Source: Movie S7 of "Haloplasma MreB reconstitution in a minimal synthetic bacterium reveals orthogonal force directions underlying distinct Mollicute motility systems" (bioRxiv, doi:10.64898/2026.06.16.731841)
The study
MreB is a bacterial relative of actin. Haloplasma, a bacterium without a detected peptidoglycan wall, has seven mreB genes. The authors put these genes, all together, in smaller sets or singly, into JCVI-syn3B, a wall-less minimal cell derived from Mycoplasma mycoides, and record cell shape and behaviour.

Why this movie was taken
It belongs to the tests of single isoforms. The cells carry only HMreB A2. Live cells were viewed by light microscopy (phase-contrast optics, 100× objective) in buffer with methylcellulose in a tunnel slide; there is no fluorescent marker, and cells look dark on grey. Two fields are shown side by side; they are not labelled, and are probably two examples of the same strain. The printed clock runs from 0.0 to 10.0 s over 301 frames, about 1/30 s apart. Scale bar 5 µm, drawn in the left panel only.

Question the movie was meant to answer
With this one MreB isoform alone, does the shape of a cell change over time or stay the same, and if it changes, where, when and how?

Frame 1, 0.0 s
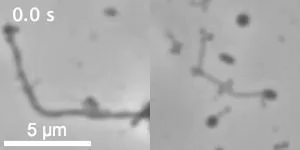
The cells here are JCVI-syn3B, a minimal mycoplasma with no peptidoglycan wall, so membrane tension, turgor and any internal scaffold set their shape. The added part is a single Haloplasma MreB, HMreB A2. In other bacteria, MreB polymerises with ATP into paired filaments that bind the inner face of the membrane (PMC4051119). In walled species these filaments guide wall synthesis, but here there is no wall to build, so any effect should come from filaments acting on the membrane directly. In syn3B, four of five Spiroplasma MreBs left cell shape unchanged when expressed singly, while certain pairs gave helices and movement (PMC9710875). The test is whether A2 alone can hold a shape, or also change it.

At the start these two fields hold round cells, short ovals and thin tubes. In the study's companion movie of single isoforms, the parental cells and the A2 cells shown are all round or oval, so the tubes here are probably rare, chosen cells. One field holds a bent filament, about 11 µm of it visible, with a swollen end and a body attached along its side. The other holds a thinner, angular one, with straight stretches joining knobbed swellings, and nearby round or angular bodies each carry a short tail.

Straight stretches in a wall-less cell suggest internal stiffening, perhaps by A2 filaments, but incomplete division or surface attachment could also produce them. With no label, MreB itself is unseen, and one frame cannot show movement.

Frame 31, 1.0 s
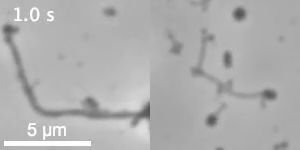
The free cells are tumbling and drifting while keeping their outlines, so this first second shows movement of whole cells and no clear change of cell shape. The short oval cell turns first one way and then the other, ending nearly upright, yet it stays about 1 µm long if both fields share one scale. The round cell wanders with reversals, and the tailed cell swings its tail toward the filament and partly back while the body hardly moves. Irregular, reversing motion of this size is what thermal agitation would give micrometre-sized bodies, so no motor activity is needed.

The long filaments keep their bends, knobs and side bodies. The thin stretch leading to the dark end body bows only slightly, probably by passive flexing. Such stable corners fit a stiff internal scaffold, possibly A2, but adhesion to the glass could hold them too. The tail appears to pivot with its body, though a flexible base cannot be excluded.

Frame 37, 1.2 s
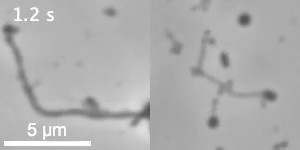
The tailed cell is the most informative here. Its tail swings about 35° in roughly 0.2 s, ending almost in line with the filament's central knot, while its round body shifts only about 0.1 µm. The tail stays nearly straight, so the turn happens at its base or by rotation of the whole cell; a round body cannot show which. The tail looks slightly longer and more beaded at the end, but tilting into the focal plane could do that, so I would not call it growth.

The long cell in the same field flexes gently. Its free knobbed end shifts about 0.2 µm and the stretch to the dark end body straightens a little, while its corners keep their places. This suggests compliant tubes between stable bends, and adhesion or an A2 scaffold remain equally possible.

The oval cell tips one way, then abruptly the other, at constant length, and the round cell drifts without deforming, still probably thermal. The thicker filament is essentially unchanged.

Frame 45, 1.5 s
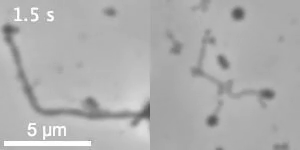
The long cell now changes shape clearly for the first time. Its thin arm between the central knot and the dark end body goes from a nearly straight line to a shallow wave. The arm holds steady at first, then bends within about 0.1 s, with a dip beside the knot and a crest farther out, while the end body moves a little over 0.1 µm inward and its small appendage swings. That shift is about what bending without shortening would give, so contraction need not be invoked. The bend could come from A2 filaments locally changing membrane curvature, or from thermal buckling of a soft tube; one bend cannot decide.

The knot and other arms hold still, so the deformation is local, and this end body is not firmly stuck to the glass.

The tailed cell's tail leans, partly returns and leans again, starting before the arm bends. The round and oval cells keep drifting and tilting without deforming. In the thick filament, the tube just past the corner starts to flicker by up to about 0.1 µm without settling in a new shape.

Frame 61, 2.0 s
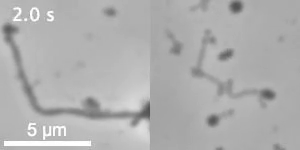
The bent arm of the long cell now holds its new shape. The dip beside the knot and the crest beyond it persist for half a second, only smoothing slightly, and neither travel along the arm nor reverse. The end body merely rocks by less than 0.1 µm. Switching driven by MreB could produce a held bend, but a soft tube with a bulky end in methylcellulose could also relax slowly, so the cause stays open. The knot and the other arms hold their form.

The thick filament, after flickering, settles into a new form near 1.8 s. The tube just past the corner lifts by about 0.15 µm toward the inside of the bend, which sharpens the corner and leaves a low, broad rise toward the side body. This small change is held to 2.0 s, so it is more than a flicker; A2-supported curvature and a slight shift of a soft tube are both possible.

The free cells turn without deforming. The oval cell rotates roughly 90° in two quick steps with a pause between them, keeping its length. The tailed cell's tail sweeps about 50° toward the arm, then swings slightly back, staying straight, which argues against growth. Both turn in the same sense, so a weak local flow may add to thermal agitation, though the round cell still wanders with reversals.

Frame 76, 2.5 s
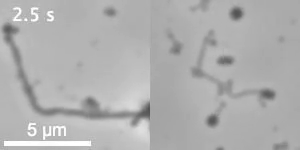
The free cells keep turning as whole bodies, now in opposite senses, which weakens my earlier suggestion of a shared local flow. The oval cell swings about 70° to past upright in 0.2 s, then reverses through roughly 110° before settling nearly level, still about 1 µm long. During that reversal the tailed cell's tail continues the other way, sweeping about 35° toward the long cell's central knot and then pausing; it stays straight, of similar length and clear of the knot. Independent, reversing turns fit thermal agitation best, although a turn this large and fast is near the upper end of what I would expect.

The long cell's wavy arm still holds its dip and crest a second after bending. At the very end its opposite, free arm flexes near the tip, moving the knobbed end about 0.2 µm within 0.1 s while its base at the corner stays put. That resembles its earlier passive flex, so it need not involve A2 activity. The thick filament holds its sharpened corner, and the rise past it only begins to steepen in the last 0.1 s.

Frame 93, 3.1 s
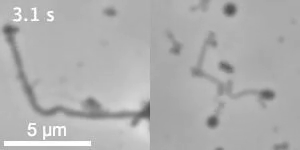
The thick filament now builds a clear kink just past its main corner. The faint rise left there since about 1.8 s has been steepening from the start of this interval, and its crest climbs steadily from about 0.1 to 0.26 µm, roughly 0.8 µm beyond the dip at the corner. The growth takes more than half a second and does not reverse. The stretch between the crest and the side body sinks by about 0.1 µm, so the rise narrows as it grows, while the side body holds still and the swollen far end shifts only about 0.1 µm. Such local, one-way growth looks less like thermal flicker. A2 filaments could be changing membrane curvature there, but slow buckling between held stretches is also possible.

The long cell's free arm behaves differently: it arches over near its knobbed tip by 2.8 s, moving it almost 0.5 µm, then begins to straighten by 3.1 s. This suggests elastic recoil of a stiffened tube, probably after passive bending. The wavy arm keeps its form, and the oval cell turns in bursts without changing length.

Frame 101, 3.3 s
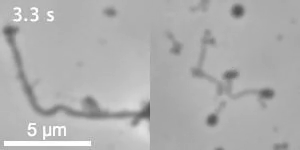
The oval cell drifts about 0.5 µm toward the long cell's central knot and ends up lying across the tip of its short upright branch. It first steepens and meets the tip at about 3.2 s, then swings back through roughly 60 to 70° to lie almost level, with no clear change in its own length. Neither the branch nor the bends beside it shift on contact, so nothing shows the branch reaching out or pulling. A chance thermal encounter is the simplest reading; the two may be stuck together or merely overlap at different depths, and only whether they now move together will tell.

The long cell's free arm completes its recoil within about 0.1 s and stands nearly straight, and a side knob at its tip stands out more, probably as the tip rotates. The thick filament's kink is still growing: its crest rises from about 0.26 to 0.32 µm and becomes rounder. It has neither travelled nor sprung back as the free arm did, which suits a lasting curvature change, though buckling between held points remains possible.

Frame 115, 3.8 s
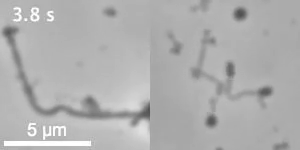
The oval cell now appears hinged to the tip of the long cell's upright branch. From about 3.4 to 3.7 s it swings through roughly 80°, from lying across the tip to standing in line with it. Its near end stays at the tip while its centre shifts about 0.3 µm, and its length hardly changes. This favours a loose attachment over simple overlap, although half a second of contact does not prove it. The branch neither bends nor shortens, so the cell probably turns by thermal agitation about a flexible contact rather than being pulled by A2.

The tailed cell's tail meanwhile swings about 50° past upright, mostly within 0.2 s, then partly returns, staying nearly straight.

The wavy arm changes its outer half. Near 3.4 s the dark end body moves about 0.2 µm across the arm's axis and turns by 15 to 20° within 0.1 s; it then rocks but does not go back. The outer crest loses about half its height as the tube comes into line with the turned end body, while the dip by the knot persists. Rotation of a heavy end body could straighten a compliant tube in this way, so A2 release need not be invoked, and the dip marks a more stable bend. The thick filament's kink is unchanged, having now lasted far longer than the free arm's recoil.

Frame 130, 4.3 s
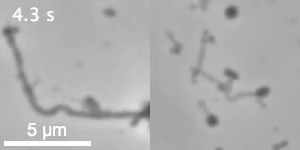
The long cell's central knot, steady until now, changes its arrangement. Between about 3.9 and 4.0 s its hanging side body swings up toward the upright branch and looks rounder, and the stretch from the knot to the corner straightens. At the corner, a small side body comes to point downward. A2 filaments could be shifting curvature at these junctions, but passive rotation of soft side bodies, or tilt through focus, would look similar.

The oval cell keeps turning in the same sense as before, over the branch tip, by about 70° by 4.1 s, then swings slightly back, still at the tip and of similar length. Staying there for roughly a second strengthens the case for a flexible attachment, with no sign of pulling.

The tailed cell's tail sweeps about 40° away from the knot, mostly after 4.1 s, confirming that the two are not joined. The wavy arm keeps its dip while its end body moves about 0.1 µm inward late in the interval. The thick filament holds its kink, now for more than a second.

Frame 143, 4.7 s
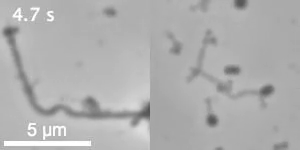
The oval cell now separates from the long cell's upright branch. It rocks across the tip until about 4.5 s, then drifts off, and by 4.7 s a clear gap lies between them. Its length stays about the same and the branch is not drawn after it. My earlier case for a flexible attachment is therefore weaker: this was at most a brief, weak contact, or simply overlap, and thermal motion explains both arrival and departure.

The long cell keeps flexing. Its dark end body moves back outward by about 0.2 µm, undoing the recent inward shift, as the dip becomes slightly shallower and the reduced outer crest stands out a little again. This reversal suits a compliant tube better than progressive contraction. The corner's small side body swings roughly 35° from pointing down to pointing obliquely away from the knot, without obvious growth; passive pivoting is likely, though A2-driven bending at its base remains possible.

The thick filament holds its kink, so the two cells still differ in how lasting their bends are.

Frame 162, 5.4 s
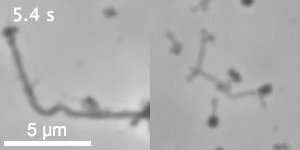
The long cell's wavy arm now loses most of what remains of its outer crest and relaxes toward a single bend. The crest had already lost about half its height near 3.4 s; here it flickers, and from about 5.1 s the stretch beyond the dip is mostly a gentle, nearly straight rise to the dark end body, while the dip beside the knot stays. The end body moves only about 0.1 µm inward, so the wave was not simply pulled straight by its end moving outward. The crest formed within about 0.1 s, stood at full height for about two seconds and then faded in stages. Slow relaxation of a soft tube could explain this, as could A2 filaments releasing local curvature. The surviving dip marks a more stable bend.

The oval cell tilts, levels, then tilts again by about 50°, drifting some 0.35 µm back toward the upright branch without changing length. Wandering back suits thermal motion, and I see no joining. The free arm leans about 0.2 µm at the end, within its usual flexing. The thick filament's kink persists, now over two seconds.

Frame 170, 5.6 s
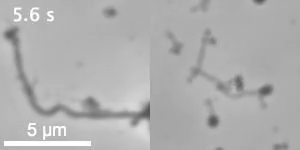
The thick filament now bends in a second place. Its long arm, straight until about 5.5 s, curves along its outer half, bringing the stretch below the swollen end over by about 0.2 µm, mostly within the last 0.1 s. The lower arm, corner and kink hold still, so this is local flexing rather than rotation of the whole cell. A2 filaments could be changing curvature there, but passive bending is equally possible until we see whether it lasts like the kink or springs back.

The long cell's free arm also leans by about 0.2 µm near its tip at the same time, within its usual flexing; its wavy arm keeps a shallow dip.

The oval cell drifts about 0.5 µm back to the long cell, steepening to nearly upright as it arrives between the short branch and the arm. Its size hardly changes and neither structure is clearly displaced, so another chance encounter or overlap is likeliest. The tailed cell's tail tilts about 20° away, still straight.

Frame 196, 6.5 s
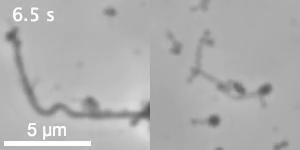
The thick filament's kink now reaches its greatest height. Its crest rises from about 0.32 to 0.41 µm, mostly between 5.8 and 6.2 s, while the swollen end comes about 0.15 µm closer to the corner and the newer curve in the long arm stays. The length along the tube hardly changes, so the end's approach is what added bending would give, not contraction. Neither bend springs back in nearly a second; A2-supported curvature and compression of a soft tube both remain possible.

The tailed cell makes its largest one-way turn so far. Its tail swings about 80° away from the long cell's knot, fast between 5.8 and 6.1 s, then slows and settles nearly level. It stays thin and roughly the same length while the round body barely shifts, so this is rotation or pivoting at the base, probably thermal.

The long cell's free arm bows gently at first. By 6.5 s its shaft has moved about 0.2 µm away from the knot and its tip hooks over, reversing the bow within about 0.1 s. Such reversal fits a flexible tube. The wavy arm's dip keeps its place but broadens into one smooth curve.

The oval cell moves off, returns and tilts without changing length. The arm does not follow it, so they are probably not firmly joined.

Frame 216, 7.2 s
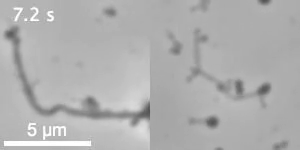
The thick filament is now undoing its kink, after holding it for nearly four seconds. The crest beyond the corner is still sharp at 6.9 s. It then sinks, and its far flank spreads into a gentle slope by 7.2 s, while the dip at the corner stays put. Meanwhile the long arm and swollen end shift outward by about 0.1 µm, roughly the slack a flattening kink would free, so the tube need not have lengthened. A2 filaments might be releasing the curvature they held, perhaps by disassembling or detaching from the membrane; a buckle slipping free of an anchor would look similar. The long cell's crest faded in much the same way, so my earlier contrast in how lasting the two cells' bends are no longer holds.

The long cell's free arm loses its tip hook by about 6.7 s, then swings about 0.5 µm away from the knot, nearly straight, again like a flexible tube. The oval cell turns upright with its near end staying over the wavy arm, without changing length; the arm barely responds, so attachment is unproven.

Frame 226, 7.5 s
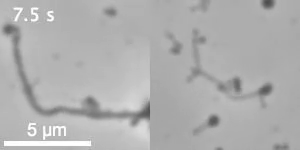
The thick filament keeps undoing its kink. The crest beyond the corner sinks steadily until it stands roughly half as high above the dip, leaving a shallow ripple, while the tube around the side body holds still. The swollen end moves about 0.25 µm up and outward and tips sideways on its neck. Flattening the kink would free some slack, but tilting of the end probably adds to that shift, so I would not infer lengthening. A smooth decay over about half a second, without overshoot, fits relaxation of a soft tube against viscous drag; A2 filaments gradually releasing the membrane would look the same.

The oval cell lifts off the wavy arm, opening a narrow gap by 7.5 s. The arm keeps its curve and is not drawn after it, which argues against firm attachment.

The tailed cell's tail continues in the same direction past level by about 35°, mostly in the last 0.1 s. It stays straight while the body barely shifts, probably another thermal turn. The long cell's free arm does not swing back this time: it stays tilted away from the knot, about 0.5 µm at its tip beyond where it had been, flexing only slightly. That is a lasting change of angle at the corner rather than its usual recoil.

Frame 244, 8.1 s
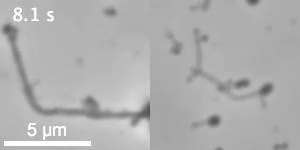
The thick filament now loses most of its acquired bends. The long arm straightens first: mostly between 7.8 and 7.9 s, the stretch below the swollen end swings outward by 0.15 to 0.2 µm. The swollen end hardly moves, so its sideways tip disappears because the neck comes into line beneath it. The shallow ripple left by the kink holds until about 8.0 s and then drops within about 0.1 s, while the side body stays put. A rise of about 0.06 µm remains past a sharp corner, so the tube is back to the form it had before the kink grew, near 2 s, and not yet to its opening form. Losing the bends in separate steps at separate places means they need not share one cause. A2 filaments might have made and released that curvature, but elastic recovery of a soft tube would also end this way.

The oval cell turns about 70° from upright to nearly level, fastest at first, passing close to the short branch and then clear of it, its length unchanged. The tailed cell's tail swings back about 20°, mostly within 0.1 s. Both still look thermal, and the wavy arm keeps its curve.

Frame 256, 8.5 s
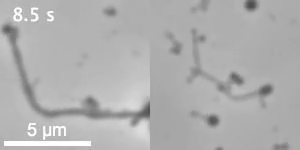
The thick filament now recovers its opening shape. Its sharp corner keeps its form until about 8.4 s. Within roughly 0.1 s it then opens into a broader curve, with its lowest point about 0.3 µm farther toward the side body, while the side body and swollen end barely move. This reverses the small sharpening of about 1.8 s, so the corner seems to switch between two nearby forms, and it is not glued to the glass. A2 filaments could be releasing curvature there, but a soft tube with a preferred resting bend would also return to it. The switch is much faster than the kink's growth.

The long cell's free arm leans about 0.2 µm farther from the knot, flexing about its new tilt, and the wavy arm keeps its curve. The oval cell turns about 55° through level and back over the branch tip at constant length, and the tailed cell's tail swings about 35° back toward the knot; both still look thermal.

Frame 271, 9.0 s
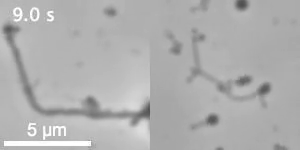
The thick filament's corner switches back again, from the broad opening form to the sharper one it held earlier. Most of this happens by about 8.8 s, and its lowest point moves about 0.25 µm back toward the long arm, while the side body stays put. The long arm straightens in step, its neck moving outward by about 0.1 µm. The corner has now gone each way more than once, over a range of about 0.1 µm, so thermal flexing between two similar resting forms is the simplest reading; A2 filaments might set those forms without actively driving the switch.

The long cell's arm holds its smooth curve until about 8.9 s, then bows more deeply as its end body moves inward by about 0.1 µm and tilts, probably passive bending.

The oval cell turns about 60° through level and drifts clear of the upright branch, which stays in place, again arguing against attachment. The tailed cell's straight tail swings about 40° away from the knot, mostly before 8.8 s, probably thermally.

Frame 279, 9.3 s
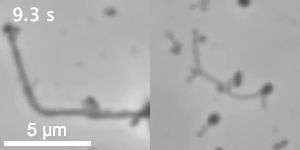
The long cell's arm partly springs back from its latest bow. Within about 0.1 s the end body moves outward by 0.1 to 0.15 µm, the curve becomes shallower, and the small appendage swings from oblique to hanging straight down. For the rest of the interval the arm stays near this form, varying only slightly. A bow that forms and recedes this quickly, as the end body moves in and then out, supports passive flexing of a compliant tube over contraction driven by A2.

The thick filament's corner flickers between its sharper and broader forms, by less than 0.1 µm, and is part way toward the broader one by 9.3 s. Its other stretches stay straight, so this is local flexing and A2's part in it remains unseen.

The oval cell hardly turns until about 9.2 s, then rotates some 60° to upright in about 0.1 s and drifts about 0.35 µm back toward the short branch. The tailed cell's tail swings about 25° farther from the knot, at nearly the same time. Neither changes length clearly, so both turns are probably thermal; their near coincidence may be chance or a brief local flow.

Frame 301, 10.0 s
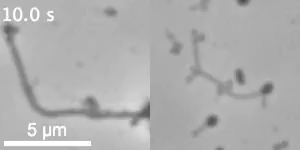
The long cell's central knot rearranges again. Within about 0.1 s its compact, dark side body becomes a paler, elongated one hanging downward, and it keeps this form to the end. The neighbouring tubes hardly move, so a soft side body has probably rotated about its junction or through the focal plane. This roughly reverses the upward swing seen near 4 s, which weakens the case for lasting, A2-driven remodelling there.

The thick filament's corner settles into its broad opening form by about 9.6 s and stays there, so this cell ends close to how it began. The long cell does not: its outer arm keeps a single curve, its end body stays turned, and its free arm remains tilted away from the knot. The oval cell rocks about upright and drifts clear of the short branch, and the tail swings back and forth by about 20°, both probably thermally.

Over ten seconds the filamentous cells did change shape, locally and often reversibly, without clear growth, contraction or travelling waves. A2 may stiffen or curve these tubes, but without an A2-free comparison of similar form or a label, its active role remains unproven.

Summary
JCVI-syn3B has no wall, so its shape depends on membrane tension, turgor and any internal scaffold. HMreB A2 probably forms membrane-bound filaments here, as MreB does elsewhere (PMC4051119), but it is unseen.

Round, oval and tailed cells drifted and turned in reversing bursts without clearly changing shape. The oval cell's mean-square turn grew roughly in proportion to time, as rotational diffusion should, so its motion needs no motor. The tubes bent locally. In the thin, knobbed cell, one arm went from nearly straight to wavy within about 0.1 s near 1.4 s. Its outer crest lost about half its height near 3.4 s, when the end body turned, and faded in stages to a single curve. Its free arm flexed and recoiled, then tilted about 0.5 µm at 7.0 to 7.2 s and stayed there. Side bodies at its junctions swung near 4 s and 9.4 s.

In the thick filament the corner sharpened slightly near 1.8 s. A kink grew past it from about 2.4 to 3.3 s, was held, rose again to about 0.4 µm by 6.5 s, and was mostly lost between 7.0 and 8.1 s. The corner then switched between its sharper and opening forms and ended in the opening one. Length along the tube stayed constant within about 3%, so bending, not contraction, explains the swollen end's approach and return.

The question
Cell shape does change in the filamentous cells, locally and within tenths of a second to seconds; the compact cells keep theirs. The frames at 0.0, 2.5, 4.7, 6.5, 7.5 and 10.0 s show the thick filament's kink absent, faint, strong, highest, shallow and gone. They also show the thin cell's arm passing from straight to wavy to a single curve that did not return to its starting form.

These cells are exceptions. The study reports that about 2 in 3,600 A2-only cells formed a transient curve that then relaxed, and its companion movie of single isoforms shows only round or oval A2 and parental cells. In the study's seven-gene strain, by contrast, a straight tube curves within about 0.2 s and the authors report curving in every cell scored. So A2 alone gives at most weak, rare, transient bending.

The movie answers where, when and in what form clearly, but the cause only partly. It does not separate A2 activity from passive bending of soft, partly held tubes. That needs A2-free tubes of similar form, and more than two fields.

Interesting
1. The thick filament's kink grew over nearly a second at one place, lasted about four seconds and vanished. A2 could form transient curvature domains, or the tube could buckle between held points. I am confident of the event, unsure of the cause. Imaging functional tagged A2 and a predicted ATPase mutant, with energy depletion as a further check, would test this.

2. The thick filament's corner moved between two nearby forms, near 1.8, 8.5 and 8.8 s and again after 9.3 s, and ended in its opening one. This suggests a preferred shape with elastic memory. Confidence is moderate, since the shifts are only about 0.1 µm and partial anchoring could do the same. Bending it with flow or optical tweezers and measuring recovery with and without A2 would help.

3. Side bodies sit at junctions and ends, and some pivot. They may be incompletely divided cells, membrane bulges or adhering neighbours. I am confident they persist, but not of their identity. Membrane dye with photobleaching of cytoplasmic fluorescent protein would show whether they share cytoplasm with the tube; longer movies could show their origin.

